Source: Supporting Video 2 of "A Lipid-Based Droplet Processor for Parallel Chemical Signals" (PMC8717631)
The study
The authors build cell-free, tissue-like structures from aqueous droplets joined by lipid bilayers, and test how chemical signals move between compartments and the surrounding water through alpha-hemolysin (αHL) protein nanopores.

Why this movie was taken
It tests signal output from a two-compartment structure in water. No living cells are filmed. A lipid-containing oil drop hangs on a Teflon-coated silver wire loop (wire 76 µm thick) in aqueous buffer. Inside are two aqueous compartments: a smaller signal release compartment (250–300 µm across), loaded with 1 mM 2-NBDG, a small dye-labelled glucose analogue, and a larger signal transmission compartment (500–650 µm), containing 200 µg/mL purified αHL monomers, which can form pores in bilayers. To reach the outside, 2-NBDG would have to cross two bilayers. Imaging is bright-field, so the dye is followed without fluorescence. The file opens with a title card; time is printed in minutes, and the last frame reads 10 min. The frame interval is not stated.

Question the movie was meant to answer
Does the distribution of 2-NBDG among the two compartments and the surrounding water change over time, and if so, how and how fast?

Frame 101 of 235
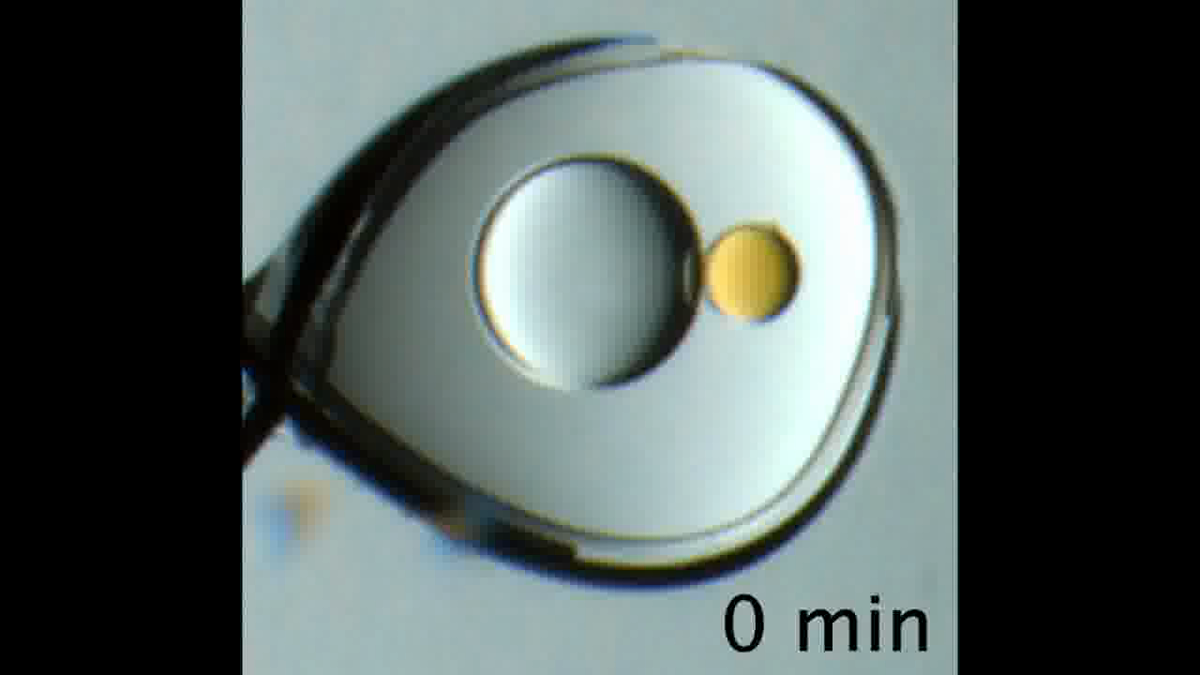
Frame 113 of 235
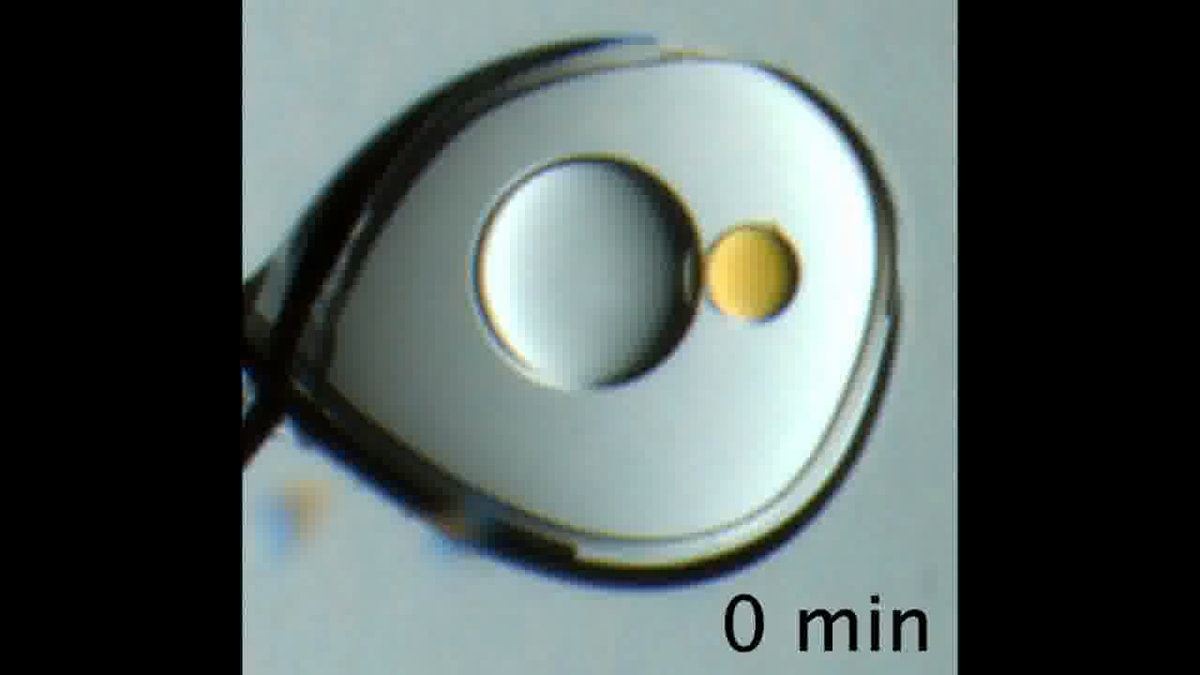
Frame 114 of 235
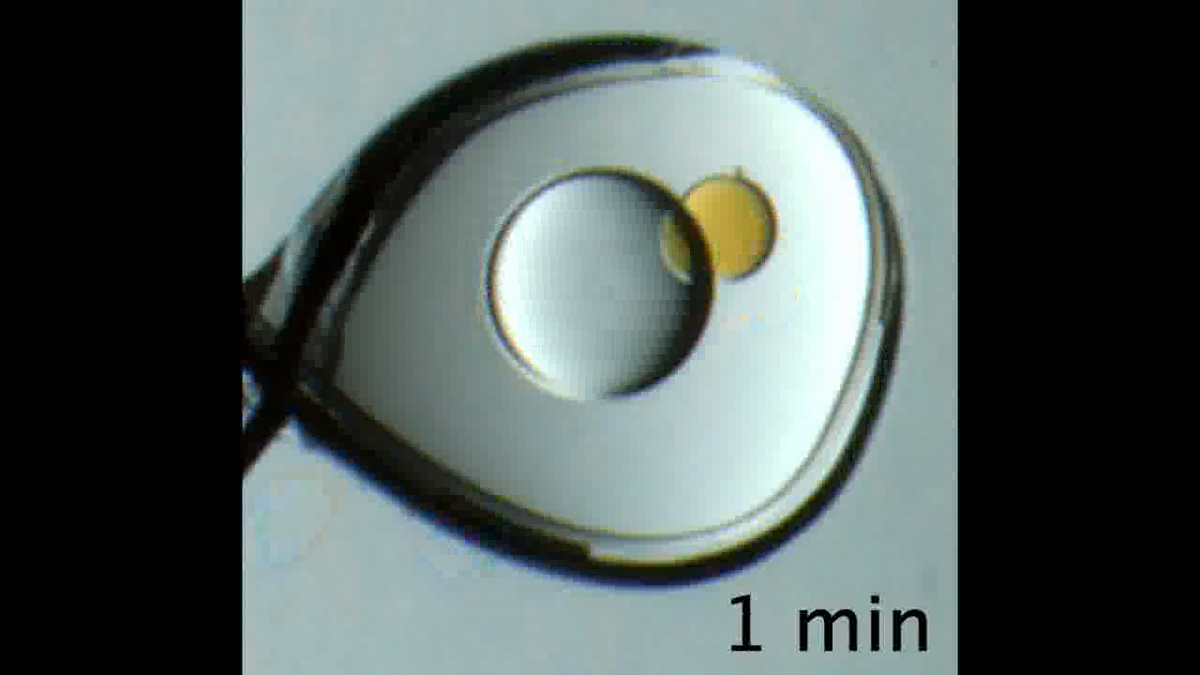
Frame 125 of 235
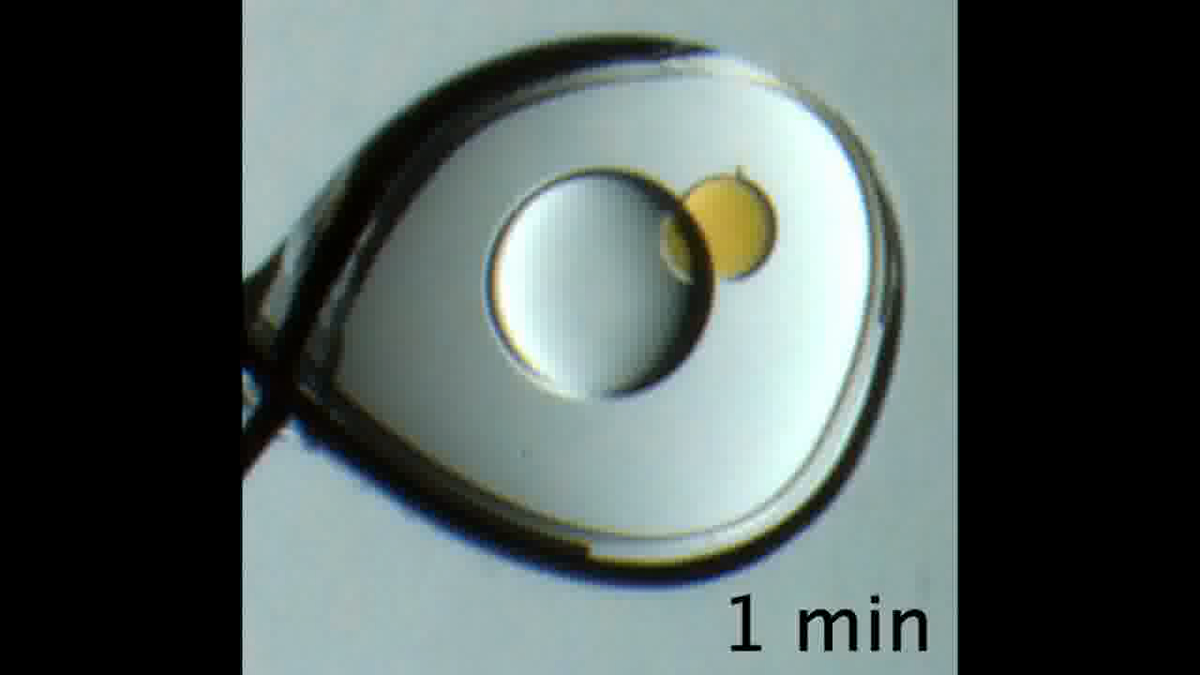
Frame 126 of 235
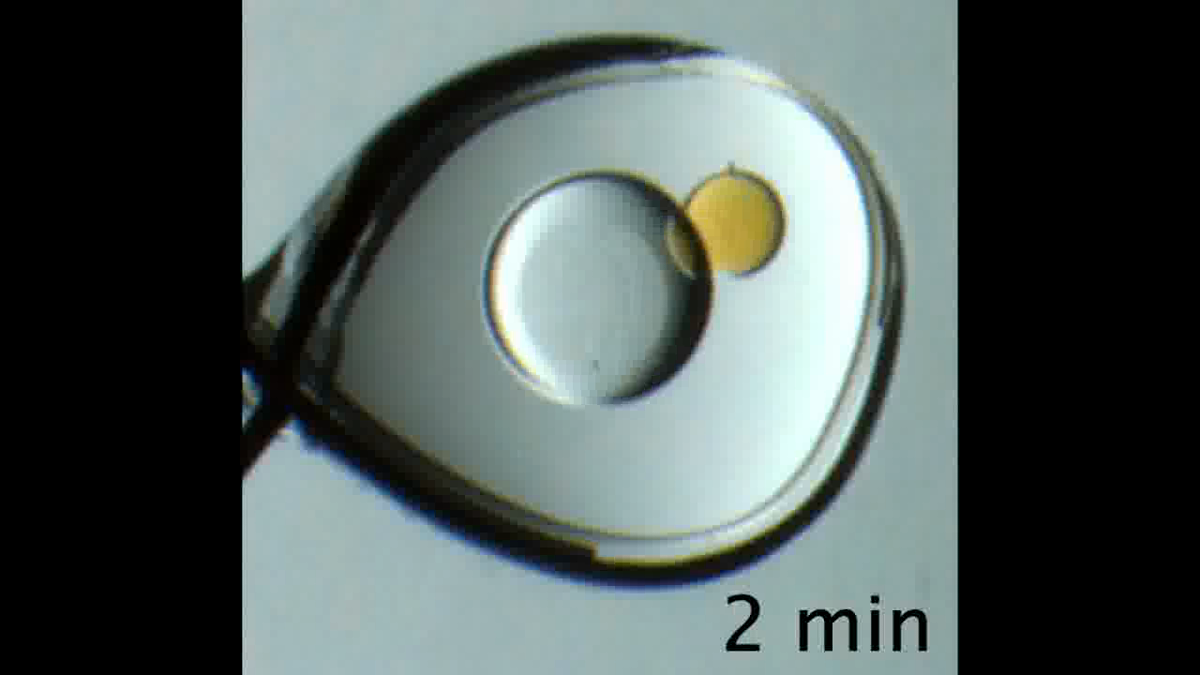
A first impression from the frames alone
Release compartment widens from the first minute, and osmotic swelling alone looks hard pressed to explain it. Seen: the release compartment appears several per cent wider at 1-2 min than at 0 min, before visible dye loss, and widens by about 15% more by 10 min. Its neighbour widens by only about 2%. Loss of 2-NBDG would remove osmolyte and favour shrinkage, and higher Laplace pressure in the smaller compartment also favours outflow, so both push the wrong way. Estimate: a 50% volume gain in 8 min for a sphere about 270 µm wide is about 10^4 µm3/s. With an assumed water permeability of some tens of µm/s and an assumed shared bilayer 100-200 µm wide, this needs an osmotic difference of hundreds of mM or more. Inference: flattening, or a large additional water-permeable contact with the bath, may contribute, and the latter would also be a direct escape route for dye. Even 2% widening of a compartment about 12 times larger in volume could represent as much absolute water as the small compartment gained, so a flow from large to small is not established.

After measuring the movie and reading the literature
Dye-releasing droplet keeps widening as it empties
In the one structure filmed, a small water droplet inside an oil drop widens steadily by about an eighth over eight minutes while its dye leaves; uptake of water is the likeliest reason, but neither its volume nor any driving force was measured.

First, what could not be tested: depth was not imaged, osmolarity was not measured, and there is no minute-by-minute pore-free movie of this experiment. Volume gain and its cause are therefore inferred, from one structure.

A small aqueous compartment holding a yellow glucose analogue sits beside a larger one holding pore-forming protein, inside an oil drop in water. Seen: in 1 of 1 structure, over about eleven distinct images, the small compartment's radius rises from 54.3 to 61.1 px between 2 and 10 min, +12.5%, at 8 of 8 one-minute steps, with the loop nearly still. The large compartment widens by 2.3%, which could be as much water. Widening in the first minute is not established: that interval includes a rearrangement, an abrupt rim change and an apparent shrinkage of the large compartment, and nothing grew from 1 to 2 min.

Comparison: widening appears in 3 of 3 readable structures with a bath, including the pore-free Fig. 3c (by eye) and one of seven compartments in Video 3, and in 0 of 2 without one (Video 1; Fig. 2b by eye). Size, lipid, dye and duration also differ, so this is an association.

The likeliest reading is water uptake (about 60%), with osmosis the main driver (about 45%). The Methods give unequal buffers and at least 10 min of resting in oil, and droplets can lose water into oil. Preconcentration or salt entry through pores could then draw water in. Several points count against this. The nominal recipe makes the dye compartment equal to the bath and weaker than its neighbour, which favours outflow. Pores that empty dye with a 1.9 min time constant should dissipate salt gradients, yet growth goes on to 10 min. The shared bilayer alone would need 0.17-1 M, so the first reader's doubt is fair for that geometry.

Flattening is the main rival (about 20%). The large compartment shows a contact disc; none was found in the small one, whose rim scales with its size. But the disc search is weak there, and late on the outline fits a circle less well and its rim pales.

The paper explains osmotic shrinkage (Fig. 5d) and does not mention swelling, though Fig. 3b,c show it. Osmotic transfer across droplet bilayers is known. What remains new is one measured, unremarked widening: a modest caution for estimates that assume constant volume.

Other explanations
1) Flattening at little or no volume change: about 20% as main cause, 40% as contributor. For: the large compartment shows a contact disc whose edge moves 0.72R to 0.80R; the small one's late residual rise and rim brightening; the 1 h compartments of Fig. 3c look flattened too. Against: no disc edge seen in the small one, but dye and shading make this a weak negative. 2) Optical magnification or focus as it shifts in the lens-like oil drop: probable for the 0 to 1 min step, about 10% for 2-10 min, where the loop is still but the droplet's depth is unknown. 3) Bulk flow from large to small through pores: about 5%; the large one widens too and Laplace pressure opposes it (established physics). 4) Second water-permeable contact of the small compartment with the bath: compatible with the best reading, about 25%; would ease the water budget; not seen. As a dye escape route it is disfavoured: without alphaHL dye stays in (text, n = 3) and the large compartment's colour index rises as the small one's falls (-0.05 at 2 min to 0.00 at 6 min). 5) Dye loss as driver: wrong sign, only 1 mM; excluded as a cause. Remaining about 5%: other.

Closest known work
Nearest: the source itself, PMC8717631 (opened): osmotic volume change of a compartment in the same design reported, as shrinkage; swelling is visible in Fig. 3b,c but undescribed. PMC5041184 (passages opened): osmotic transfer across a droplet bilayer, 23 pL/s under 5 M NaCl; same kind of process, but surfactant bilayer, no pores, no bath. PMC10552762 (passages opened): droplet pairs change volume under salt gradients (monoolein 56 um/s) and lose water into oil; different membrane. PMC12272041 (passages opened): droplets in oil shrink by water loss, at 36-43 C; opposite direction, supports preconcentration only by analogy. PMC7192927 and PMC4233688: queried, no matching passage. What is left as new: only the measured, steady minute-scale widening of one release compartment while it empties.

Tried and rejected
Half-maximum edge fit of the large compartment (wrong edge, 155-161 px), replaced by the dark-rim fit of a check. Dark-rim fit of the small compartment at 0 min (residual above 1 px). Video 3 fits to red, grey and green (unstable); colour-mask sizes there fall (green 222 to 209 px, yellow area 11487 to 5742 px) because compartments overlap, so not used as volume. Video 1 threshold areas (follow brightness and merging), replaced by edge fits; its left, filling compartment appears to rise 142.3 to 146.1 px, confounded by rising fluorescence. Dye dilution as volume gauge fails because dye leaves. Disc search in the small compartment, large one's disc as positive control: none found.

